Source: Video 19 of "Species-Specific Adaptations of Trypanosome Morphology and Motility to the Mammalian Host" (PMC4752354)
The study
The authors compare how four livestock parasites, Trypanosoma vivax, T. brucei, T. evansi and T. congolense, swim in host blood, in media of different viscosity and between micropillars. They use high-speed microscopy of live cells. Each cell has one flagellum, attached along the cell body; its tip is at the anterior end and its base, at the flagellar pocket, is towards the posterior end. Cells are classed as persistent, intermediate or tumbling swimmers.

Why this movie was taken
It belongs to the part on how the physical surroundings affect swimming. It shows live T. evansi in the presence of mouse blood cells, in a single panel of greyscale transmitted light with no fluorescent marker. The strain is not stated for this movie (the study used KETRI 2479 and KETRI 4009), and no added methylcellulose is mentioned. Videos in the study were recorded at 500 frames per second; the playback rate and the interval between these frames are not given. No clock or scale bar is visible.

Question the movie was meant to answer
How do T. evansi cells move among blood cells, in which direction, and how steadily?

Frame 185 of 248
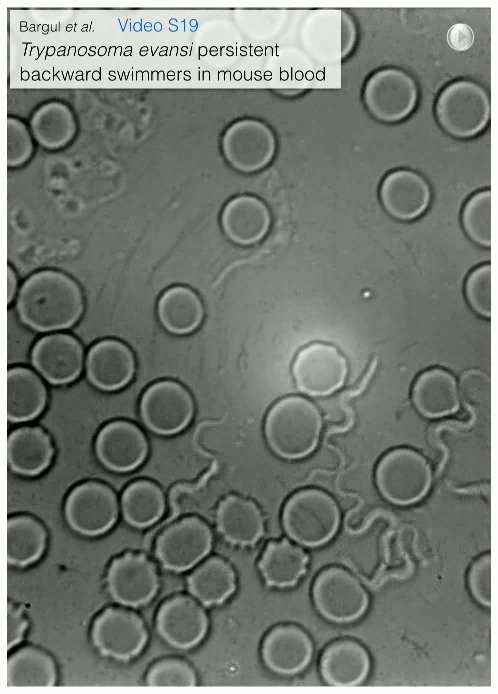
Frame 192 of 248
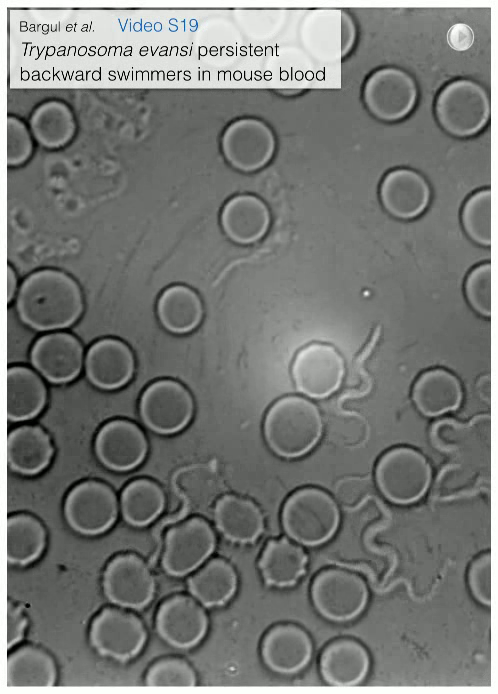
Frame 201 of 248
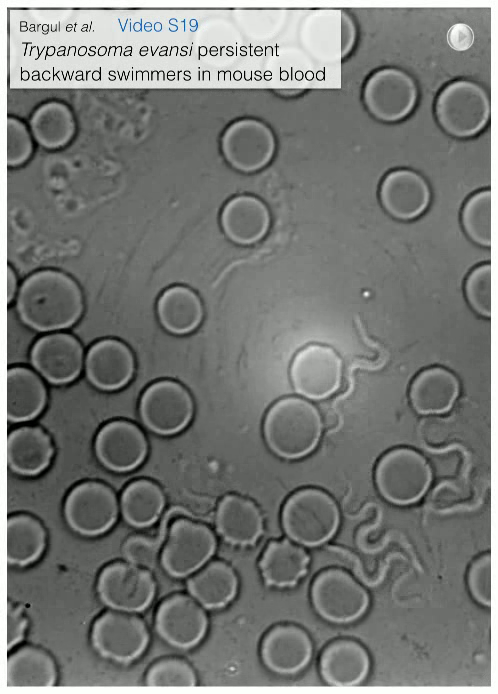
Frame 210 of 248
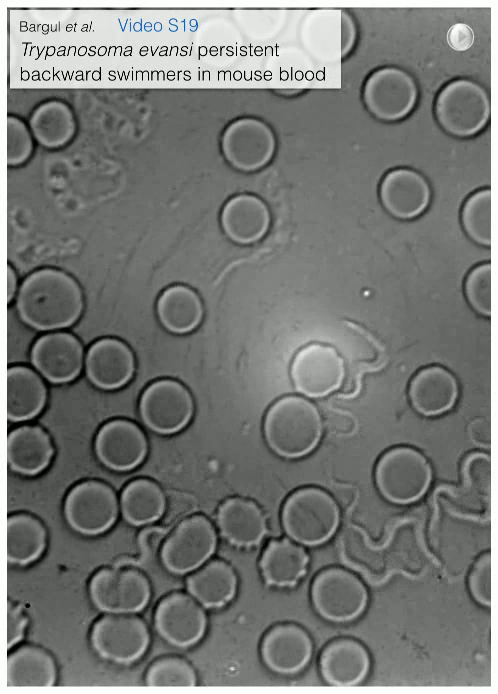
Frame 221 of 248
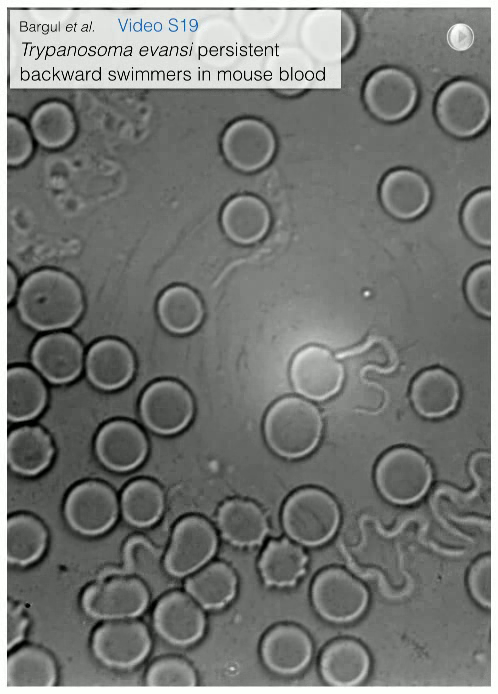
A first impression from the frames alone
Crenated red cells lose spicules when pressed, and do not regain them by the end. Seen: the first cell is spiky until about 182-185, smooths as the parasite's thick end arrives (189-192), then becomes notched and bean-shaped with few spicules to 245. Its crenated neighbour, squeezed by the displaced oval cell, also loses spicules on part of its margin from about 192. Crenated cells not squeezed in this way, next to the first gap, stay spiky, so a general focus or medium change is unlikely. Inference: load stretches the membrane, or contact locally reverses crenation chemically or by lifting the cell off glass. The neighbour smooths without evident direct parasite contact, which favours mechanics.

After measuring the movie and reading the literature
Some pressed spiky red cells smooth, then partly respike
In one movie, four of six spiky red blood cells that were pressed by a swimming parasite or a neighbouring cell became smoother, and three of those regained some of their spikes before the end, so the loss is not generally lasting.

Crenated red cells carry blunt spikes round the rim. The first reader saw two lose spikes as a T. evansi cell pushed through a cluster, and thought the loss lasted to the end. The loss is real in some cells; the lasting part is not general; and the cause is untested, because nothing here measures force, cell height or recovery long after release.

Six crenated cells were pressed or jostled in this movie. Two kept their spikes: one was notched by a parasite at frames 20, 62 and 80 and still shows fine spikes away from the notch, and one was jostled and lost only a little roughness. Four smoothed. The middle neighbour fell from 0.74 to 0.34 px on its free margin without visible parasite contact; a third cell, missed by the reader, fell from 0.67 to 0.27 when pressed by the first. A cell near the bright spot, poked by another parasite, fell from 0.58 to 0.15 on its far side. An independent outline method agrees for these three. The first cell smooths by eye, but its outline could not be measured reliably. Round cells and local sharpness are steady, so focus change is unlikely.

Three of the four smoothed cells partly regained spikes. The poked cell returned to 0.45 within about 20 frames; the middle and third cells regained roughly a quarter of the loss in the first method. The first cell is still pressed at the end and cannot be judged.

Several results limit the claim. The poked cell did not smooth clearly when flattened again at frames 119-130, and a later dip is not seen by the second method. Roughness does not follow aspect ratio or solidity closely. Projected area falls slightly, so simple stretching is not shown and tilt or bulging remains a live rival. Bumps return at similar angles, but had never vanished, so this is no test of memory. In video S3 one of three pressed crenated cells smoothed, without measured recovery; four other movies were not tested.

A mechanical, mostly elastic response is the best reading; smoothing under a neighbour, and a touched cell that stays spiky, argue against chemistry. The source paper does not mention it in the passages and figures examined. Reversible obstacle-driven deformation of ordinary red cells is known, and a simulated echinocyte keeps its spikes. This is a modest new case of known elasticity.

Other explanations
1. Tilt, rolling or bulging moves rim spicules out of the imaged profile (about 17% as main cause; likely contributes in A1). For: projected area falls, and cells such as C2 keep spicules despite notching. Against: bump angles in A2, A3 and U1 stay within about 10 degrees, and sharpness nearby is stable. Not excluded without depth images. 
2. Chemical reversal by parasite contact or secretion (about 3%). Against: A2 and A3 smooth without visible parasite contact; C2 is touched and stays spiky; U1 respikes with the parasite still near. No conditioned-medium test exists. 
3. Lift off glass, reversing the glass effect (about 3%): not tested; return in about 20 frames seems fast for it (inference). 
4. Focus or medium change (about 2%): sharpness stable; C1 and C2 stay spiky. 
5. Lasting loss, the reader's title: contradicted by 3 of 4 smoothed cells in this movie; untestable in A1; in S3 the number did not recover.

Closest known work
Nearest opened: PMC8303182 (passages). Same: red cells deformed by obstacles recover reversibly; it cites recovery of about 1 s after pipette ejection. Differs: discocytes, no echinocytes observed, no parasites. Left as new: crenated cells, the pressing agent, and partial loss and return of rim spicules. 
PMC9132841 (opened, passages): simulated echinocyte in a capillary keeps its spicules after deformation; agrees with C2 and C1, contrasts with A2, A3, U1. 
PMC10288613 (opened, passages): ibuprofen-induced spicules form and dissolve reversibly over minutes; chemical, not mechanical. 
PMC6474605 (listing only): echinocyte shape from bending and skeletal shear. 
Shape memory and repeat spicule positions in older literature: recalled as a lead, not found in the searches.

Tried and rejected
The first contour tracker lost A1 after about f194, C2 on contact and U2 after about f100, and N1 merged at contacts. A second U1 tracker lost frames, and its script stopped at the position test, redone in a check. Circular-shift test of spicule memory rejected as proof: spicules are quasi-periodic and never fully vanished. First S3 script and first second-method script gave no output; rerun as 35 and 41. In S3 one control track had 2 frames and another drifted; both discarded; the remaining crenated track stays 0.76-0.92. Second-method outlines of C2, and of A1 at folds, are unreliable and not used as evidence of smoothing. Real time: 16 s over 248 frames would be about 65 ms per frame, but the file does not state this and the caption's distance and speed do not agree with 16 s, so times are given in frames.

